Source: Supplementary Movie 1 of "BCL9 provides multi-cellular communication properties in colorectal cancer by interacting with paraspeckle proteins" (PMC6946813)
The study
The authors work with human colorectal cancer cell lines, patient samples and mouse xenografts, and test what BCL9, known as a Wnt/β-catenin co-activator, does in one molecular subtype of the disease. Part of the work asks about calcium signalling in the cultured cells.

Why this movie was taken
It is part of the basic description of calcium in cultured colorectal cancer cells with no stimulus reported. Cells express the calcium sensor GCaMP5 (green, brighter when calcium rises; resting brightness can also differ with sensor level). One square field is shown at a time, with black side bars; a title card names the line, the first being RKO. The text describes imaging RKO, Colo320, SW620, LS174T and DLD-1; which of these follow RKO, and in what order, is unsure without the later cards. The methods give live confocal imaging, one image every 0.5 s for 30 min; playback speed is not stated. No clock or scale bar is visible in the frames supplied.

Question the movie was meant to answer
Does calcium change over time in unstimulated cells, in which cells, and does this differ between cell lines?

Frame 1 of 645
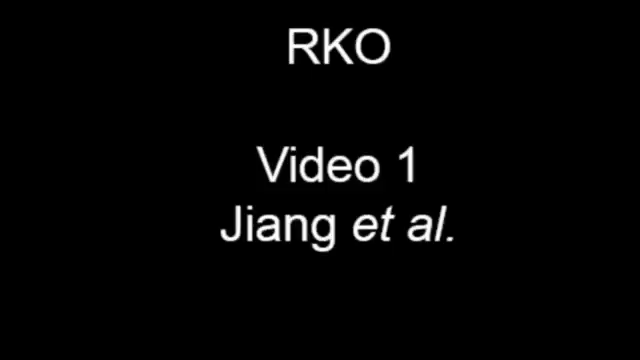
RKO cells, a human colorectal cancer line, are the first population to be tested, but this opening frame is only their title card, so it shows no cells and says nothing yet about their calcium.

From other work, a resting cell holds cytosolic calcium near 100 nM, roughly ten-thousand-fold below the medium, because pumps export it across the plasma membrane and SERCA loads it into the endoplasmic reticulum. Calcium rises when channels open, either IP3 receptors releasing the store or plasma-membrane channels admitting it from outside, and the pumps then bring it back down. GCaMP5 reports this because calcium-bound calmodulin wraps its M13 peptide and brightens the attached GFP. A brief flash would therefore mean a transient, whereas steady brightness could simply mean more sensor.

With no stimulus reported, the experiment asks whether these cells generate calcium signals themselves. Isolated flashes would suggest cell-autonomous release or entry; a sequence running from neighbour to neighbour would suggest communication, perhaps through gap junctions or secreted ATP. RKO is known to be poorly differentiated and to lack the APC mutation common in this cancer, but that does not predict its calcium behaviour. The baseline has to come from the first cell images.

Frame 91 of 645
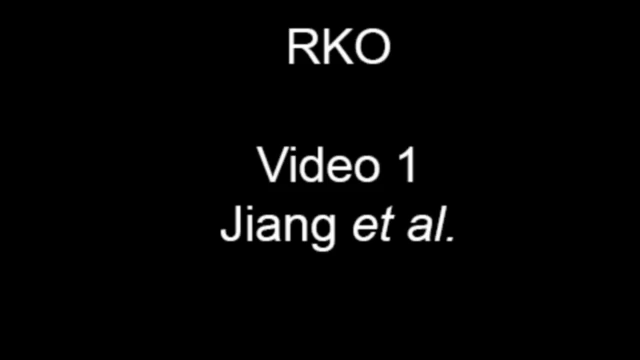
The RKO cells have still not been shown: their title card stays up through frame 91, so this stretch says nothing about whether their calcium is quiet or active. The absence of GCaMP5 signal here is an absence of cells in view, not evidence of low calcium, and these frames should not be counted as recording time for the line.

When the cells do appear, the useful comparison will be each cell against its own earlier brightness, because sensor level probably varies between cells.

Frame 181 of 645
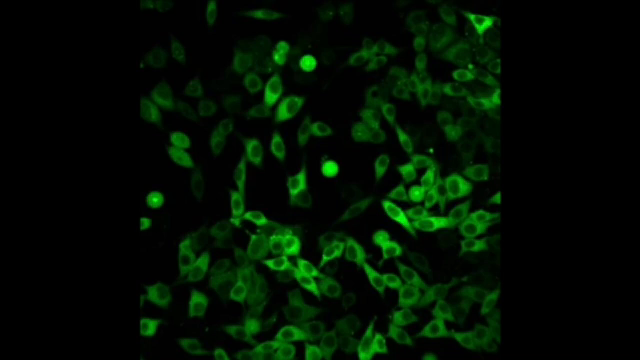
The cells, presumably RKO since theirs was the last card shown, now give a baseline: a loosely packed population of spindle-shaped and polygonal cells, many touching neighbours. Most hold GCaMP5 in the cytoplasm around a darker nucleus, as is common for this sensor, so the signal mainly reports cytosolic calcium. Brightness varies several-fold even between adjacent cells. Unequal sensor expression probably explains much of this, though one image cannot exclude a bright cell caught mid-transient.

A few rounded cells are bright throughout, with no dark nucleus. They could be in mitosis, when the nuclear envelope breaks down and cytosolic protein mixes in, or dying, with leaky membranes and high calcium; small blebs beside one make death plausible there. Rounding also concentrates sensor in the optical section, so their brightness is not proof of raised calcium. Spontaneous activity remains untested until these same cells are seen again.

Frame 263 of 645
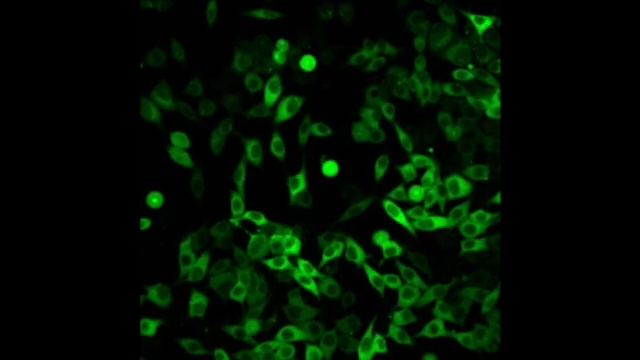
Individual RKO cells raise their calcium spontaneously, one after another at scattered sites, while most of the population stays quiet. One cell packed against a rounded neighbour nearly doubles in brightness by about frame 195 and is back at baseline by about 211, while the cells touching it hold steady. Its unchanged outline points to a calcium transient rather than more sensor or rounding. A dim cell above that cluster then rises about 3.6-fold between 197 and 229, a dim cell across the field about 3.3-fold between 229 and 259, and a cell near the lower margin about 1.7-fold, settling above its start. By the current frame a cell at the side margin is still high, having risen since 241.

The spread through each cell suggests a global rise, probably IP3-receptor release with or without entry, followed by pumping back into the store and out of the cell. The scattered order favours independent firing over a wave. The arched cell beside the first responder brightens slowly by about half, but only some 40 frames later, too late to look like a direct relay. True durations are unknown without the playback speed.

Steady brightness differences elsewhere make unequal sensor level the likelier explanation for most bright cells, since two strong responders began among the dimmest. The rounded cells also stay bright, so they are not showing brief transients.

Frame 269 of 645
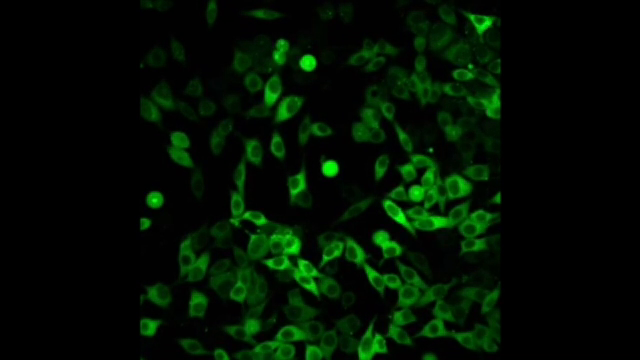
Isolated firing continues in the RKO population even over this short interval: a small cell in the corner cluster begins to brighten, about 1.5-fold between frames 265 and 269, while the cells packed around it do not change. The margin cell that rose earlier holds its raised calcium, so its release or entry is still outpacing or balancing removal. The arched cell beside the first responder keeps fading toward its earlier level. The first responder itself does not fire again, and nothing passes through the cells touching it.

Most other cells keep their brightness, including the dim spindle cell in the central gap, which fits scattered, cell-autonomous firing on a stable baseline, with pumps and leak probably in balance in most cells. It cannot show that the silent cells are incapable of firing, because the window is only a few movie frames. Its real length is also uncertain: a full 30 min recording would hold about 3,600 images, more than this whole movie, so images must have been skipped or only excerpts shown.

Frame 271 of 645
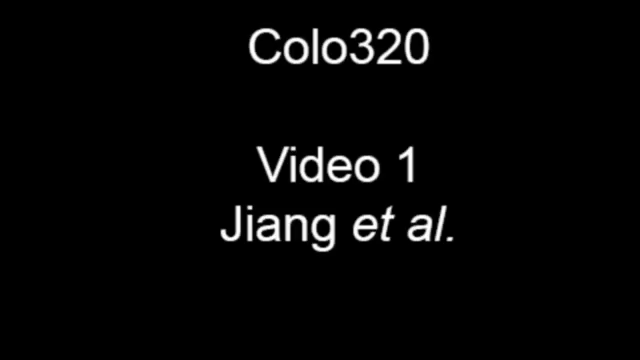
The RKO recording has ended with most cells quiet but one margin cell still high and another just rising, and Colo320 is the next line to be tested; this card shows no cells, so nothing yet can be said about their calcium. Its place after the last field supports the earlier assumption that those cells were RKO. Their record is therefore six clear transients in separate cells, plus one slower rise, among mostly steady cells, with no wave. The last two were cut off before any recovery.

From other work, Colo320 differs in ways that could matter: it carries truncated APC and amplified MYC, has neuroendocrine features, including reported serotonin and catecholamine production, and grows as rounded, loosely attached cells. Voltage-gated calcium entry or secreted messengers might therefore drive its activity, but that is a guess. Rounding would also be a weaker hint of mitosis or death than in RKO. The fair comparison will be how many cells fire, how often and whether neighbours fire together, since resting brightness also depends on sensor level.

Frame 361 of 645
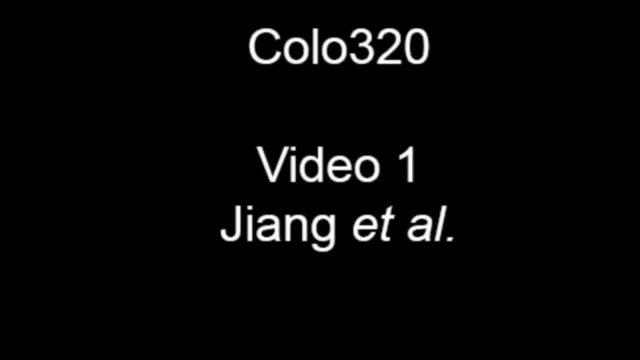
The Colo320 cells have still not come into view: their title card stays up through frame 361, so this interval adds nothing about whether they fire spontaneously. As with the RKO card, the lack of GCaMP5 signal is not evidence of quiet cells, and these frames must be left out of any firing rate for either line.

When the cells do appear, the first images can only set each cell's baseline. A real difference from RKO would be more cells rising and recovering, or the same cells doing so repeatedly; a brighter field alone could just be more sensor. If Colo320 cells are rounded and loosely attached, as known from other work, an apparent flash should also be checked for a cell shifting through the confocal section.

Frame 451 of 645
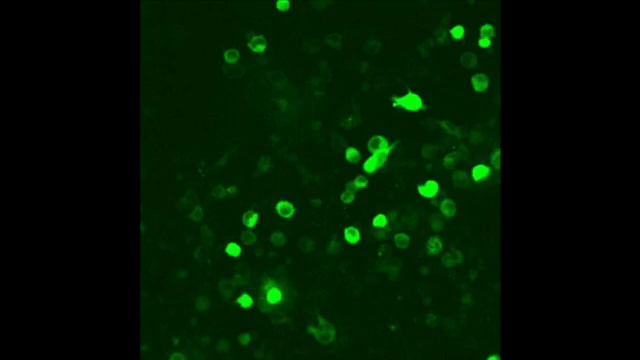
The Colo320 cells now give their baseline: mostly rounded cells, single or in small clusters, with a few extending short processes, as expected from this line's known loose attachment. In many, GCaMP5 forms a rim of cytoplasm around a large dark nucleus, so those cells mainly report cytosolic calcium. With fewer broad contacts than in the RKO field, direct spread through gap junctions has less opportunity here, though secreted messengers could still link separated cells.

Brightness differs even more widely than in RKO, from barely visible cells to some filled throughout. Unequal sensor expression and cells lying at different depths probably explain much of this; the brightest could also be stressed cells with sustained high calcium, or cells caught firing. Because the brightest look saturated, a further rise in them could be hidden, making the moderately bright cells with visible nuclei the better test. One image shows no transient, so spontaneous activity remains untested.

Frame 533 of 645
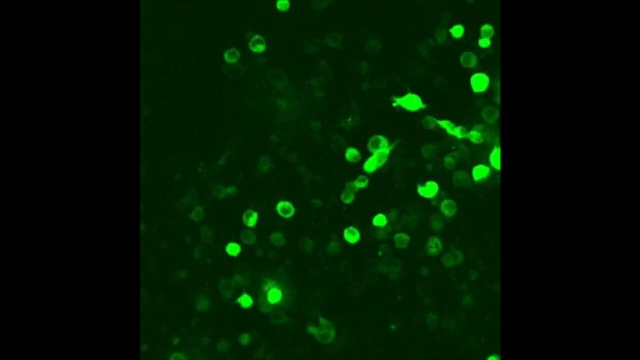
Colo320 cells now fire as a local group, the first sign here of calcium activity passing between cells. All hold steady until about frame 515. At 517–519 the cell at the field's edge and dim cells strung along the margin rise together, two- to three-fold. A dim cell just inward follows at 519–525, the elongated cells beyond it and the larger rounded cell along the margin at 523–525, a faint cell at the chain's far end by about 530, and a second, dimmer rounded cell farther along the margin is rising by the current frame. The rest of the field is unchanged, which argues against a focus shift.

This order suggests a wave entering from the margin, its source perhaps out of view. As the elongated cells fill with signal, a thin process becomes visible running from them to the saturated spindle cell, so some cells that looked separate are probably joined. Contact or gap junctions could therefore carry the signal along the chain, while the rounded responders still look separated, which would suit a secreted messenger such as ATP acting through purinergic receptors and IP3-driven store release. Neither is tested here, and recovery is only beginning.

Several cells that were barely visible at baseline therefore carried working sensor at low calcium, so dimness was not just poor expression or depth.

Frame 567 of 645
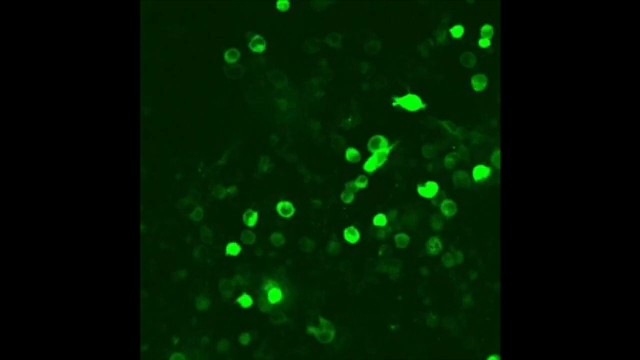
The Colo320 cells that fired as a group now clear their calcium while the wave's last part still travels along the margin, so the rise was a transient in viable, responsive cells rather than lasting overload. The dimmer rounded cell reaches its peak, about double, near frames 535–539 and fades by about 547. Beyond it, a rounded cell near the upper margin climbs slowly by about a third to a peak near 547, then sinks. No farther cell rises.

The elongated cells and the faint cell at their far end recover early, falling steeply by 539 and nearing baseline by about 545. The edge cell, among the first to rise, dims later, by about 550. The larger rounded cell along the margin stays saturated until about 552, then falls by 560 with its outline intact. SERCA and plasma-membrane pumps probably drive the fall once release or entry channels close. Recovery does not follow firing order, so each cell seems to set its own duration, perhaps through receptor number, continued entry or pump capacity; saturation also hides when the rounded cell began to decline.

The smaller, slower rise in the last cell suggests the signal weakened with distance, as a diluted or degraded messenger would, though a less responsive cell is possible. The saturated spindle cell beyond the chain could have responded unseen.

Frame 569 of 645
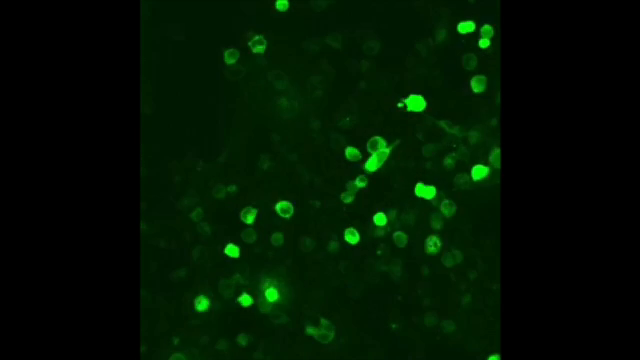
The Colo320 cells have remodelled their shapes between two adjacent movie frames, 567 and 568, all across the field. That is too much for 0.5 s of cell movement, so images were probably skipped here, and neither the gap's length nor any speed can be read.

The saturated spindle cell is now more rounded, with its processes largely withdrawn; the small bright knob that sat by one process remains beside it. Actomyosin contraction could do this, as could entry into mitosis or early death. The notched cell and a teardrop-shaped cell near the upper margin are now two-lobed, which could be cytokinesis or simply motile reshaping; saturation hides the nuclei that would decide it. This remodelling makes it unlikely that the brightest cells are all dead.

One rounded cell at the lower margin is about three times brighter than before while its neighbours are little changed. It had been brightening only slightly before the gap. A calcium rise, sustained overload or settling of this loosely attached cell into the optical section would all fit, since its onset was lost; recovery would favour a calcium transient. The earlier responders remain near baseline, so no second group event is seen.

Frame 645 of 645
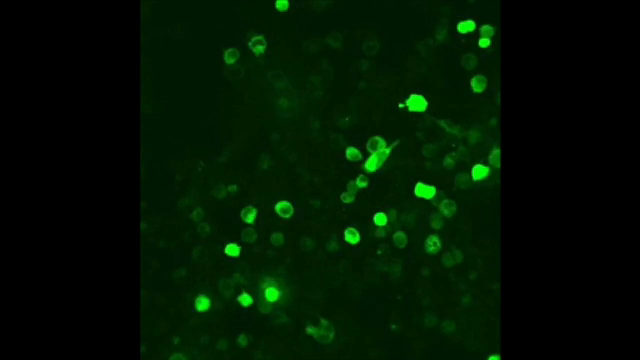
A second group of Colo320 cells fires and fully recovers, so neighbouring cells have now signalled together twice, in contrast to RKO's isolated transients. An elongated cell near the upper margin rises first, about four-fold, by frame 582. The rounded cell beside the two-lobed one follows at about 585, dim cells farther inward at 593–597, and still farther inward ones at 601–605. Down the side, the dimmer rounded cell rises at about 596 and the larger one at 602–605. The first cell is almost back at baseline by then, while the larger rounded cell stays saturated through about 625 and clears by 640.

Three rounded cells along this side fire in both events, but in reverse order. The one near the upper margin rose last and weakly before, and now rises early and saturates. So the cells have no fixed leader; the order and strength depend on where the signal starts, and it can travel both ways.

Spread across gaps in more than one direction favours a diffusible messenger, perhaps ATP, over gap junctions alone, though neither is tested. The earlier elongated responders stay quiet, suggesting a local trigger. The bright lower-margin cell never recovers, which weakens a calcium-transient reading, and the notched cell's indentation shallows, arguing against cytokinesis. One field per line cannot establish a general difference.

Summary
Cultured colorectal cancer cells generate calcium rises without any reported stimulus and then mostly clear them. GCaMP5 reports the rise; IP3-receptor release or channel entry probably drives it, and SERCA and plasma-membrane pumps probably end it, though none of these was tested.

RKO cells, in view from frame 181 to 269, are mostly steady. Six separate cells fire at scattered sites and times, by about 1.5- to 3.6-fold, while the cells touching them do not follow; one more brightens slowly. Two were still high or rising when the clip ended.

Colo320 cells, in view by frame 451, fire as local groups. In the first event, cells at the field's margin rise at 517–519, cells inward and along the margin follow by 525, and the last, weakest responders peak by about 547; most have recovered by 560. Images appear to be skipped at 567–568, where many cells change shape. A second event starts near the upper margin by 582, spreads inward and down the side by 605 and clears by about 640. Three rounded cells join both events, in reverse order. Most other cells keep their brightness. Real durations are unknown because playback speed is not given.

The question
The movie answers the question partly. Calcium does change in unstimulated cells of both lines, but in a minority of them: isolated RKO cells and neighbouring Colo320 cells in sequence (517–560 and 581–640). In these fields the lines differ mainly in pattern, isolated against grouped firing. Whether that is a stable property of each line is not shown, because there is one field per line and the excerpts are short, unequal and of unknown real length. Sensor saturation also hides changes in the brightest Colo320 cells. The other lines named in the text do not appear, and BCL9 is not manipulated here. Spontaneous transients and intercellular waves have been reported in another colon cancer line, HCT-8 (PMC12153901).

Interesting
First, Colo320 signals cross apparent gaps and run both ways through the same three cells, with the last of them in the first event responding weakly. A secreted messenger such as ATP, diluted with distance, could do this (moderate confidence). Thin processes could also connect cells: one joining the elongated responders to the spindle cell becomes visible only as they fire. Apyrase, purinergic blockers, gap-junction blockers and fast perfusion, which would sweep a messenger downstream, would separate these.

Second, recovery does not follow firing order: the larger rounded cell stays bright after earlier responders dim, in both events. Cells may differ in receptor number, continued entry or pump capacity (good confidence that durations differ, low on cause, since saturation distorts timing). A lower-affinity or ratiometric sensor, with calcium-free medium or pump inhibitors, would test this.

Third, one lower-margin Colo320 cell is about three times brighter after the skipped interval and stays so to frame 645, while the spindle cell has rounded up. Sustained calcium, early death or mitosis are possible, as is movement into focus for the first cell (low confidence). Ratiometric imaging with a DNA dye, annexin V and propidium iodide would distinguish them.

